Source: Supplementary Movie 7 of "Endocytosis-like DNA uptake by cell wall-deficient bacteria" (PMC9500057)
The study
The authors work with L-forms of the filamentous actinomycete Kitasatospora viridifaciens, cells that proliferate without a cell wall. They ask whether and how such cells take up DNA and other material from outside, and examine the vesicles found inside them.

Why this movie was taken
To follow internal vesicles in live cells over time. The strain is L-form line alpha carrying pRed*, which makes mCherry in the cytoplasm; the authors identify a vesicle as a region lacking mCherry. Cells were resuspended in fresh LPB medium, settled in a glass-bottom well, and kept at 30 °C. Left: brightfield. Right: mCherry (red), same field. Z-stacks were taken every 15 min for 17.5 h on an automated widefield-type imager (60× air); the movie shows only the part from 15:00 to 17:30 (clock in h:min, 11 frames). A vesicle was present in the cell of interest from the start of imaging. The white arrow is not explained, but presumably marks that cell. Scale bar 5 µm.

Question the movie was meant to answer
What, if anything, happens to an internal vesicle in an L-form cell over time?

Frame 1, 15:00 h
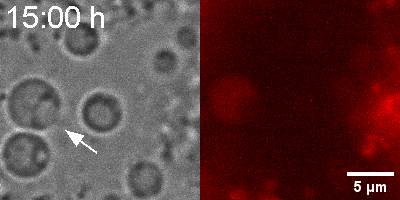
L-forms of *Kitasatospora viridifaciens* live without a peptidoglycan wall, so a flexible plasma membrane alone encloses the cytoplasm and membrane tension rounds them into spheres. Other work shows that L-forms of several species proliferate by irregular blebbing, tubulation and vesiculation, driven by excess membrane rather than the usual division machinery (PMC4244569). In *Listeria* L-forms, invaginations are thought to pinch off as internal vesicles that hold outside fluid (PMC5123018), and something similar could happen here. Cytoplasmic mCherry would be excluded from such a compartment; the movie asks whether the compartment persists, grows, fuses with the surface or breaks open.

At 15 h the presumed cell of interest is an intact sphere about 5.6 µm across. Its diffuse mCherry shows that it still holds its cytoplasm. A paler, rounded compartment reaching about 2.5 µm into the cell lies against its edge on the arrow side, bounded by a dark rim and flanked by two darker spots. mCherry there is less than half as strong as on the opposite side, as expected if the vesicle excludes cytoplasm, with the remainder probably blur from above and below. One frame cannot show whether the vesicle is sealed or open to the outside.

The cell just below also carries a small pale inclusion, but it and several other neighbours show little mCherry. They may express it poorly, have leaked it, or have bleached during 15 h of repeated imaging. The brighter signal on the far side comes from a crowded, out-of-focus cluster.

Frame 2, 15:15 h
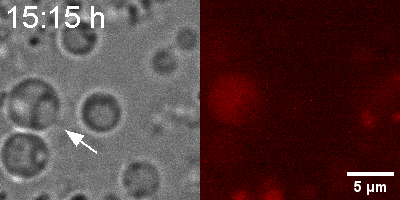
The cell of interest keeps its internal compartment and its cytoplasm: it is still about 5.6 µm across, with mCherry retained throughout, so the plasma membrane has neither ruptured nor visibly taken the vesicle back to the surface. The vesicle shows a sharper, darker rim, but its inner boundary still lies about 2.5 µm from the cell edge and the two dark spots flanking it are the same distance apart. It has therefore not grown; the stronger rim is most likely a small focal shift. mCherry over the vesicle is still about a third weaker than elsewhere in the cell, a shallower gap than at 15:00, probably because more fluorescent cytoplasm above or below it is in the focal volume.

A pale patch has appeared on the opposite side of the cell. It has no matching gap in mCherry, so nothing shows that it excludes cytoplasm. It could be a structure brought into focus or a loose body lying over or under the cell, rather than a second vesicle.

The crowded cells on the far side have thinned out and their mCherry haze has faded, most likely because loose cells drifted away; lysis was not seen.

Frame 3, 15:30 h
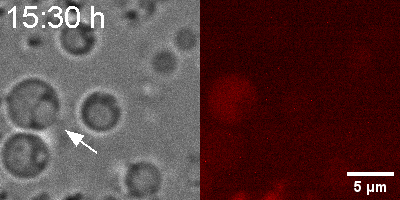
The vesicle persists as a separate compartment of unchanged size, and the cell around it stays intact: the plasma membrane still encloses a sphere of about 5.6 µm filled with mCherry. The vesicle remains pressed against the arrow-side edge, with its inner boundary again about 2.5 µm from that edge. mCherry is weaker on the vesicle's side, at roughly 60% of the level elsewhere in the cell, which fits a lumen that excludes cytoplasm. If its membrane had opened into the cytoplasm, mCherry should have diffused in within seconds. An opening to the medium is harder to exclude, because a narrow neck would be invisible here.

The pale patch on the cell's opposite side has gone, which argues against a second stable vesicle. The neighbour below keeps its small inclusion, and it does hold a little mCherry, seen as a weak disc. The last fluorescent material on the far side has disappeared along with its brightfield shapes, again suggesting drift, although lysis between frames remains possible.

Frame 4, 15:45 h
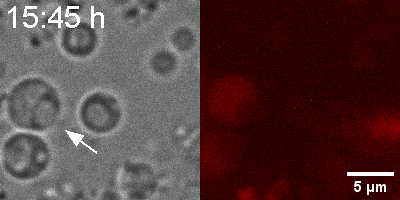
The vesicle remains a separate compartment inside the intact cell of interest, with no sign of rupture or enlargement. Its inner boundary still lies about 2.5 µm from the arrow-side edge, where it has been since 15:00, so neither swelling nor shrinkage has begun. The host is still about 5.6 µm across, and mCherry on the vesicle's side is only about 40% of that on the far side. Its cytoplasm is therefore retained and has not visibly filled the lumen.

The neighbour below shows a bright new spot in addition to its small inclusion. mCherry in the neighbour has risen on the same side, so this is not a gap in the cytoplasm; a fluorescent body lying over or under the cell is more likely than a second vesicle. A lower, more distant cell has lost its crisp round outline, either because its membrane is deforming or because other bodies overlap it. Diffuse mCherry at the far side has reappeared with small bright bodies nearby, most likely out-of-focus material drifting in.

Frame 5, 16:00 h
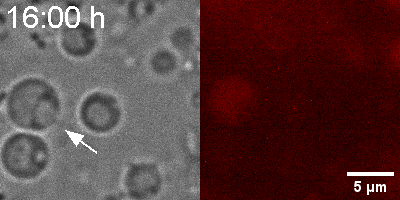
The vesicle and its host cell are essentially unchanged, so the compartment has now lasted a full hour without visibly filling with cytoplasm, merging with the surface or breaking open. The plasma membrane still encloses a sphere of about 5.6 µm, and the vesicle's dark, curved boundary keeps its place about 2.5 µm in from the arrow-side edge. The host's mCherry remains, though dim, and is about half as strong on the vesicle's side. That stability fits an internal membrane under little net osmotic stress, with the lumen probably close to balance with the cytoplasm, but it does not show whether the vesicle is sealed from the medium.

The neighbour below keeps its small inclusion, while the bright spot seen beside it at 15:45 has gone, together with the extra mCherry there. That supports a passing body rather than a second vesicle. The more distant lower cell is again distinctly rounded, so its blurred outline at 15:45 was probably due to overlapping bodies rather than membrane deformation. The far-side mCherry haze has gone and a fainter one has appeared elsewhere, which supports drifting out-of-focus cells over local lysis.

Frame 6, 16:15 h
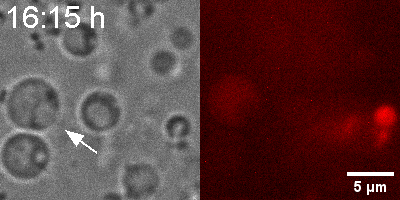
The vesicle stays inside an intact host cell, which is still about 5.6 µm across and filled with dim mCherry. Its inner boundary keeps its place and remains as distinct as before, and mCherry on that side is still only a little over half of the level elsewhere. The lumen therefore still excludes cytoplasm. A dark spot again marks where the boundary's upper end meets the cell edge, probably cytoplasm wedged between the vesicle and the plasma membrane. Nothing indicates opening or fusion with the surface.

The clearest change is a new arrival: a small L-form, about 2.5 µm wide, has settled on the far side with a smaller fluorescent body beside it. Nothing was there to give rise to it 15 minutes ago, so it most likely drifted in. The smaller body may be attached progeny or just a neighbour. Its mCherry is much brighter than the host's. The newcomer may simply express more, or it may have come from outside the repeatedly illuminated field and so have bleached less. Its brightfield centre is pale, but its position does not match well between the two channels, probably because it moves between exposures, so whether that pale centre excludes mCherry cannot be tested.

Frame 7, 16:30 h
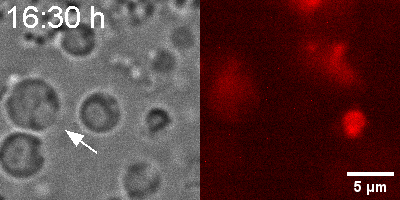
The neighbour below the arrowed host has probably opened its small internal compartment to the medium. The pale inclusion, steady next to its edge from 15:00 to 16:15, is gone, and the cell outline now has an inward notch about 0.5 µm deep at the same place. The simplest reading is that the thin membrane between lumen and medium gave way or fused with the plasma membrane, leaving a pocket. The cell has otherwise stayed rounded, so it did not burst, and it has shifted about 0.4 µm away from the notched side. Rotation could instead have turned an existing surface pocket into profile, and its weak mCherry cannot settle this.

The arrowed host keeps its own vesicle: the boundary is still about 2.5 µm from the edge and mCherry remains much weaker on that side. The host's signal is boosted on the opposite side, where a small fluorescent body has come to lie against or over it.

The small bright L-form has moved about 2 µm, and its smaller companion now overlaps it in one oval signal. Moving together suggests they adhere; fusion is not shown. The new diffuse mCherry matches blurred bodies that have drifted in.

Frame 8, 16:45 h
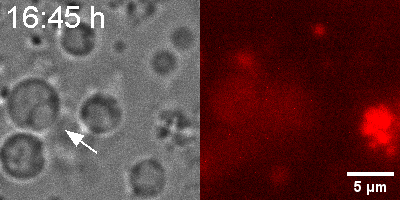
The host keeps its vesicle for another 15 minutes: the plasma membrane is still round and intact, and the curved inner boundary again lies about 2.5 µm in from the arrow-side edge. The mCherry test fails in this frame, though. The signal over the host has not fallen but risen, because a broad haze now covers the host and the cell beside it. Blurred bodies visible in brightfield around both cells probably carry this fluorescence, lying above or below them, so it hides the vesicle's gap and says nothing about leakage.

The neighbour below has not regained its inclusion. Its notch is shallower, about 0.4 µm, and the edge there is still flattened. That fits an opened pocket that membrane tension is slowly pulling flat, and is harder to explain by a passing focus change; rotation remains possible.

On the far side, a cluster of small, closely packed, very bright bodies, about 4 µm across, replaces the small L-form. L-forms can fragment into progeny, but this cluster holds more than three times the mCherry signal of that cell, so most of it probably drifted in.

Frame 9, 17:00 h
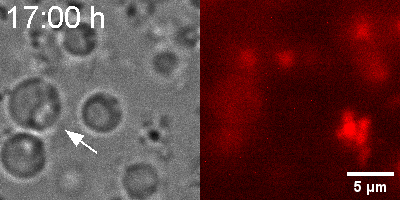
The host's vesicle persists, with its inner boundary still about 2.5 µm from the arrow-side edge. A narrow, bright, uneven patch about 1 by 2 µm now lies over its lumen. It could be folding of the vesicle membrane, but loose material lying above or below the cell explains it more simply: an mCherry haze covers the host, and the cell below has gained a bright spot in the same frame that sits close to a fluorescent body. Rupture is not shown, and the haze hides the vesicle's mCherry gap.

The host's plasma membrane still forms an intact sphere of about 5.6 µm. The neighbour's bright spot is not its old inclusion, because it lies about 1.5 µm from that site. The inclusion remains missing there, and the edge is only slightly flattened where the notch was, so the pocket continues to smooth out.

The bright cluster has moved about 2.5 to 3 µm toward the host and separated into lobes with a little over half its former signal, probably by drifting and loosening; lysis of some bodies remains possible.

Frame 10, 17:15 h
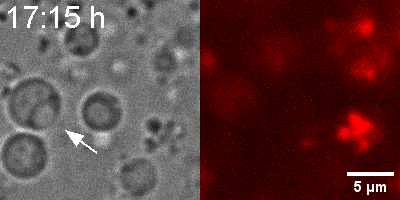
The vesicle is still a closed-looking compartment in the host, and the bright patch seen over it at 17:00 has gone. A smooth, curved boundary again marks an oval reaching about 2.5 µm in from the arrow-side edge, exactly where it has lain since 15:00. With the overlying haze cleared, mCherry on the vesicle's side is again only about half of the level elsewhere in the cell, well above the noise. The lumen therefore still excludes cytoplasm, and the patch at 17:00 was not a collapse.

The host's plasma membrane remains a smooth sphere of unchanged size, and its mCherry stands out as a disc of about the cell's own size, so the cell has kept its cytoplasm. The signal is roughly a third weaker than at 15:00. Bleaching under repeated imaging is the likeliest reason, since the cell has lost neither volume nor outline. The surrounding haze has gone without any neighbour bursting, so it probably came from drifting, out-of-focus bodies.

The neighbour below is now smoothly round at the former notch, without its inclusion, as expected if an opened pocket has been absorbed into the surface. The bright cluster has stayed nearby with almost the same total signal and only rearranged lobes.

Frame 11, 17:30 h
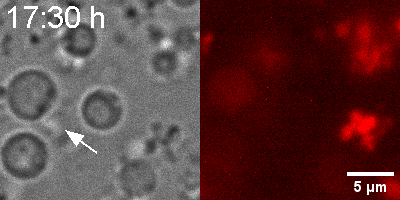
The host has lost its vesicle while surviving itself. The oval boundary, which held the same place in every earlier frame, is gone, while neighbouring cells stay crisp, so a focus shift alone is an unlikely cause. mCherry now fills the cell evenly: the vesicle's side, about half as bright 15 minutes ago, matches the rest. The plasma membrane is closed around it, so the cell did not lyse.

The vesicle probably opened outward or was expelled. The host has shrunk from about 5.6 to 5.3 µm, while its neighbours kept their size, and has shifted about 1 µm, largely away from the vesicle side and also away from the cell below it. Its rim is flattened on the former vesicle side, between two dark patches that resemble the spots that flanked the vesicle but lie closer together. That is what a pocket pulled nearly flat would leave. Pale material with faint mCherry lies where this side of the cell used to be. Discharging the lumen would reduce the cell's volume, whereas rupture into the cytoplasm would largely conserve it. The pale material could have drifted in, however, and internal rupture or a vesicle hidden by rotation is not fully excluded.

The loss took under 15 minutes after 2 h 15 min of unchanged size here, suggesting sudden membrane failure or fusion rather than gradual shrinkage. The bright cluster has only rearranged.

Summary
These L-forms have no cell wall, so membrane tension and osmotic balance alone hold them round. The arrowed cell, about 5.6 µm across, carries an internal vesicle that reaches about 2.5 µm in from its edge. From 15:00 to 17:15 this boundary did not move measurably; apparent changes, such as the bright patch at 17:00, were passing and probably due to focus or drifting material. mCherry on the vesicle's side was about 40 to 65% of that elsewhere whenever no haze covered the cell, as expected if the lumen excludes cytoplasm. By 17:30 the vesicle was gone and mCherry filled the cell evenly. The host remained closed, but was about 0.3 µm narrower, flattened on the former vesicle side and displaced by about 1 µm, largely away from it. The neighbour below gave a smaller, earlier example: between 16:15 and 16:30 its steady inclusion vanished and a notch appeared at the same site, which flattened out by 17:15. Bright small bodies mostly drifted and clustered.

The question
The vesicle persists for hours and then disappears abruptly, without killing its host. The movie answers this well for persistence (2 h 15 min here, and about 17 h if it is the vesicle reported from the start) and for loss between 17:15 and 17:30, which both brightfield and mCherry show. How it was lost is not directly seen. The smaller host, its flattened rim, its shift and the pale material outside favour discharge or expulsion to the medium. Rupture into the cytoplasm, or rotation hiding the vesicle, is less likely but possible: the decisive step falls between frames, and mixing with so small a lumen would dilute mCherry too little to detect. This is one clear case, plus a probable second in a neighbour, and the vesicle's origin is not shown.

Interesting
1. The host's diameter falls from about 5.6 to 5.3 µm, a loss of roughly 14 µm³, comparable to a vesicle of about 8 to 12 µm³. In another movie of this strain (Supplementary Movie 5), the cell's area drops about 5% when its vesicle is lost, while its total mCherry stays within 1%, which also fits loss of lumen rather than cytoplasm (moderate confidence in the shrinkage, low in the match). Imaging every few seconds with a membrane dye and a preloaded lumen dye would test this.

2. The neighbour's inclusion turned into a notch that smoothed out over about 45 minutes, and the host's rim was flattened after its own loss. Vesicles pressed against the edge may open outward as pockets that are then absorbed (moderate confidence). Whether they start sealed or keep a narrow neck is unknown. An impermeant dye added late, bleaching of the lumen, and electron tomography would distinguish these.

3. mCherry varies widely: large resident cells are dim, while small arriving bodies are very bright. Bleaching probably contributes: the host fades by roughly a third from 15:00 to 17:15, and in Supplementary Movie 6 cells that begin bright fade through the night. Expression, reporter loss or leakage could add to it (high confidence in the variation, moderate in bleaching). Comparing cells outside the illuminated field at the end would test this.

